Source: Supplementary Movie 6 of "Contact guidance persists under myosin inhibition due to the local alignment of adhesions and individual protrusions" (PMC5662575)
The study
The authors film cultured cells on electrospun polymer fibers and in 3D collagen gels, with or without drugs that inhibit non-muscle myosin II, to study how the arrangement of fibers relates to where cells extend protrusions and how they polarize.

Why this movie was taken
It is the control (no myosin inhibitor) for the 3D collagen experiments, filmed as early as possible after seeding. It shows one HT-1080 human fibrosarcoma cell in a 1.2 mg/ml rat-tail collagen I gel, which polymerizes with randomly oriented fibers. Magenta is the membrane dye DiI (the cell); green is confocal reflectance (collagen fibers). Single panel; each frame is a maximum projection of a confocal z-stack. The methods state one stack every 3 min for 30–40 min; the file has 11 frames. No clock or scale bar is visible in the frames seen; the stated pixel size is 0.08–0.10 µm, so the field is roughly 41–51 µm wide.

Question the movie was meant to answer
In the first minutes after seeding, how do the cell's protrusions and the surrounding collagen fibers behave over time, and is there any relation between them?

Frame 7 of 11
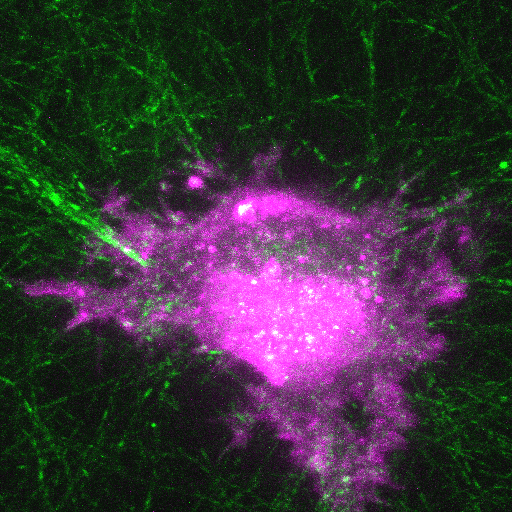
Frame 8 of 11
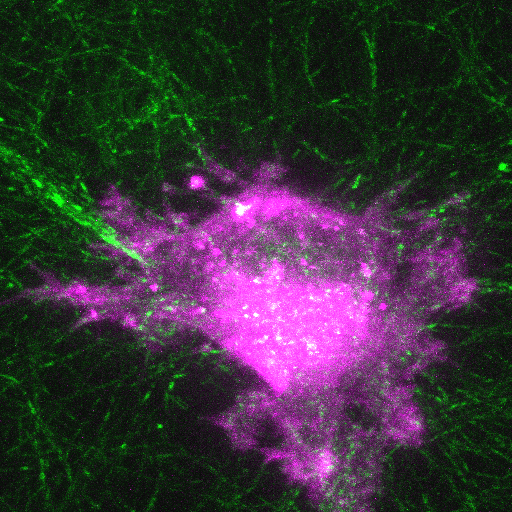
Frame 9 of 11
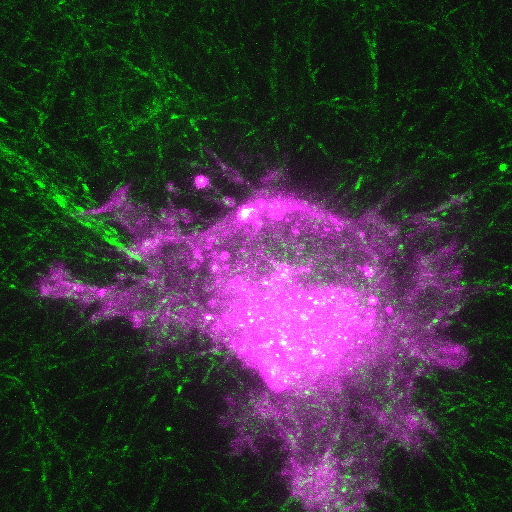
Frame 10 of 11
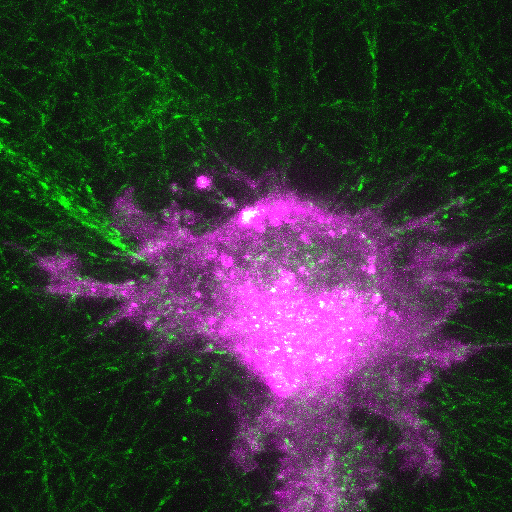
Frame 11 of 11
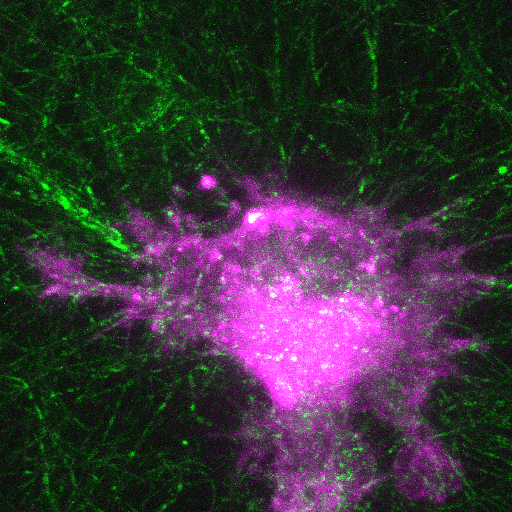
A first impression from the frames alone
Collagen pull is delayed and pulsed, and may be exerted by a short-lived side lobe. Seen: a small bright collagen feature left of the lower protrusion hardly changes position in the contact sheets through about frame 8. It then shifts toward the protrusion in frame 9 and jumps about 1-1.5 µm in frame 10. A lobe left of the strand becomes rounded in frame 8, grows through frame 10 and fades in frame 11, when the strong pull has eased. Known: cells can haul fibers in by extending, gripping and retracting a protrusion. Inference: this secondary lobe, rather than the main strand, may have gripped the fiber and reeled it in. The unmoving early phase could be inward pull cancelled by downward drift. The fiber could also have slipped free of a crosslink or been dragged by the body.

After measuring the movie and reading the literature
Cell pulls one collagen patch in two bouts
In one cancer cell, a patch of collagen was drawn inward, paused for about 12 minutes, then was drawn about 2.5 µm toward the cell's lower protrusion over 9 minutes; whether a small side lobe or the main protrusion pulled it could not be settled, and the direction at the fastest step favours the main one.

The collagen jump is real. It is not simply delayed, and the claim that a side lobe did the pulling is not supported.

Seen, one event in one cell: a reflective dot in the lower-left gap takes drift-corrected steps of 10.3, 4.6, 2.4, 1.3, 2.3, 0.4, 5.7, 8.1, 16.9 and 2.8 px. The largest is about 1.4 µm; frames 7-10 total about 2.5 µm. A fiber node nearby shares the burst and far gel moves much less, so this is local gel deformation. But the patch had already moved about 15 px toward the cell underside in frames 1-3 before stalling, and drift was too small to hide a pull during the stall. There were two bouts.

Tests of the lobe idea. First, direction: at onset and at 8>9 the lobe and the main lower strand fit about equally; at the largest step, 9>10, the strand fits better in 6 of 6 analysis settings (13° against 24° in the main one), and the dot points 31° away from the lobe. Second, timing: across three thresholds the lobe's edge is still advancing when the gel starts to come in, and it withdraws only 1-6 px during each of the next two steps. A 15-px withdrawal at one height is not typical of the edge. Third, collagen inside the lobe could not be followed. In favour of the lobe stand its growth before the burst and one convergence fit at 8>9. I therefore commit to pull by the lower protrusion as a whole, about 65%, lobe alone 15%. Body drag contributes: the body's lower-left edge shifts in a similar direction at 8>9 and 9>10, though too little, and hardly at all at 7>8.

Untested: which structure holds the fibers, adhesion, depth, and myosin. The single blebbistatin collagen cell has no late burst, but it has some early motion (8 windows over 6 px in the first interval), and one cell per condition cannot carry a drug claim.

The paper already reports protrusion/retraction cycles that move and align collagen, shows the lower strand compacting fibers (Fig. 7a.iii), and reports little movement with blebbistatin. It does not show this gap or late burst. The nearest opened paper, PMC6946139, measured protrusion-linked, non-continuous matrix pull at far better time resolution; PMC6472805 and PMC4643399 report early recruitment and repetitive tugging.

What remains new is small: the same patch pulled one way, resting, then pulled another way. It needs the original z-stacks and more control cells.

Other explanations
(a) The side lobe alone grips and reels, about 15%. For: it grows before and at burst onset; 8>9 vectors converge near (258,441), inside its outline; dot aim at 7>8. Against: strand fits better at 9>10 in 6 of 6 settings; lobe edge, median over y=405-455 at three thresholds, advances 6-11 px at 7>8 while gel is already incoming, withdraws only 1-6 px at 8>9 and 1-6 px (none to little) at 9>10, when gel moves 17 px. The 15-px withdrawal is one row only. At 10>11 it withdraws -2 to +7 px while gel stops. Lobe collagen untrackable (red-green correlation 0.5-0.8). Other convergence fits lie outside or unstable.

(b) Drag by the shifting cell body, about 12% as main cause. For: lower-left edge shifts (+5,+3), (+6,+6), (+4,+5) px at 8>9 to 10>11, in a direction like the gel's. Against: at 7>8 it shifts (+1,+2) while gel moves 5-6 px; at 9>10 the dot moves about twice as far. Pull aimed at the body is 46-85° off at 8>9 and 9>10.

(c) Crosslink slip or recoil, about 6% as main cause. For: abrupt; no rebound in one frame. Against: neighbours accelerate from 7>8.

(d) Drift, focus or noise, about 2%. Drift small, dot amplitude 119-157 from frame 5, but depth change cannot be excluded.

(e) Early pull hidden by downward drift: rejected for frames 3-7.

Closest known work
Nearest: PMC6946139 (opened). Endothelial sprouts: a retracting protrusion pulls beads toward itself, with non-continuous activity, at 4 s-1 min. Same: episodic, protrusion-linked pull. Differs: sprouts, 3D beads, retraction actually matched to displacement, which failed here.

PMC6472805 (opened): collagen and fibrin recruited within minutes of seeding; filopodia attach, contract, repeat. Differs: no timing of one patch in the passages read.

PMC4643399 (opened): repetitive 'matrix tugging' by retracting adhesions in fibroblasts. Differs: adhesion scale.

PMC9098560 (opened): bladder cancer cells, pushing then pulling collagen, 10 min interval.

PMC4909212, PMC3316584: search results only, not opened.

Left as new: only the two-bout, direction-changing history of one patch in one cell.

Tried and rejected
Lobe versus strand direction test with two window sizes and three drift choices: replaced my earlier preference for the lobe, which rested on one convergence fit (8>9). Fits at 7>8, 9>10 and 10>11 were unstable. Lobe edge at three thresholds: no consistent retraction with the burst. Phase correlation of the gap against frame 1 failed. Tracking inside the lobe failed. Neighbour filtering left only 5 vectors per bin near the dot at 9>10. Drift cannot be fixed independently because the whole field strains inward.

Movie 7 comparison: windows over 6 px in the ten intervals are 8, 2, 1, 0, 0, 0, 0, 0, 0, 0, against control 42, 6, 0, 1, 1, 3, 2, 31, 5, 7. So early blebbistatin motion is not zero, and most control intervals are also quiet.

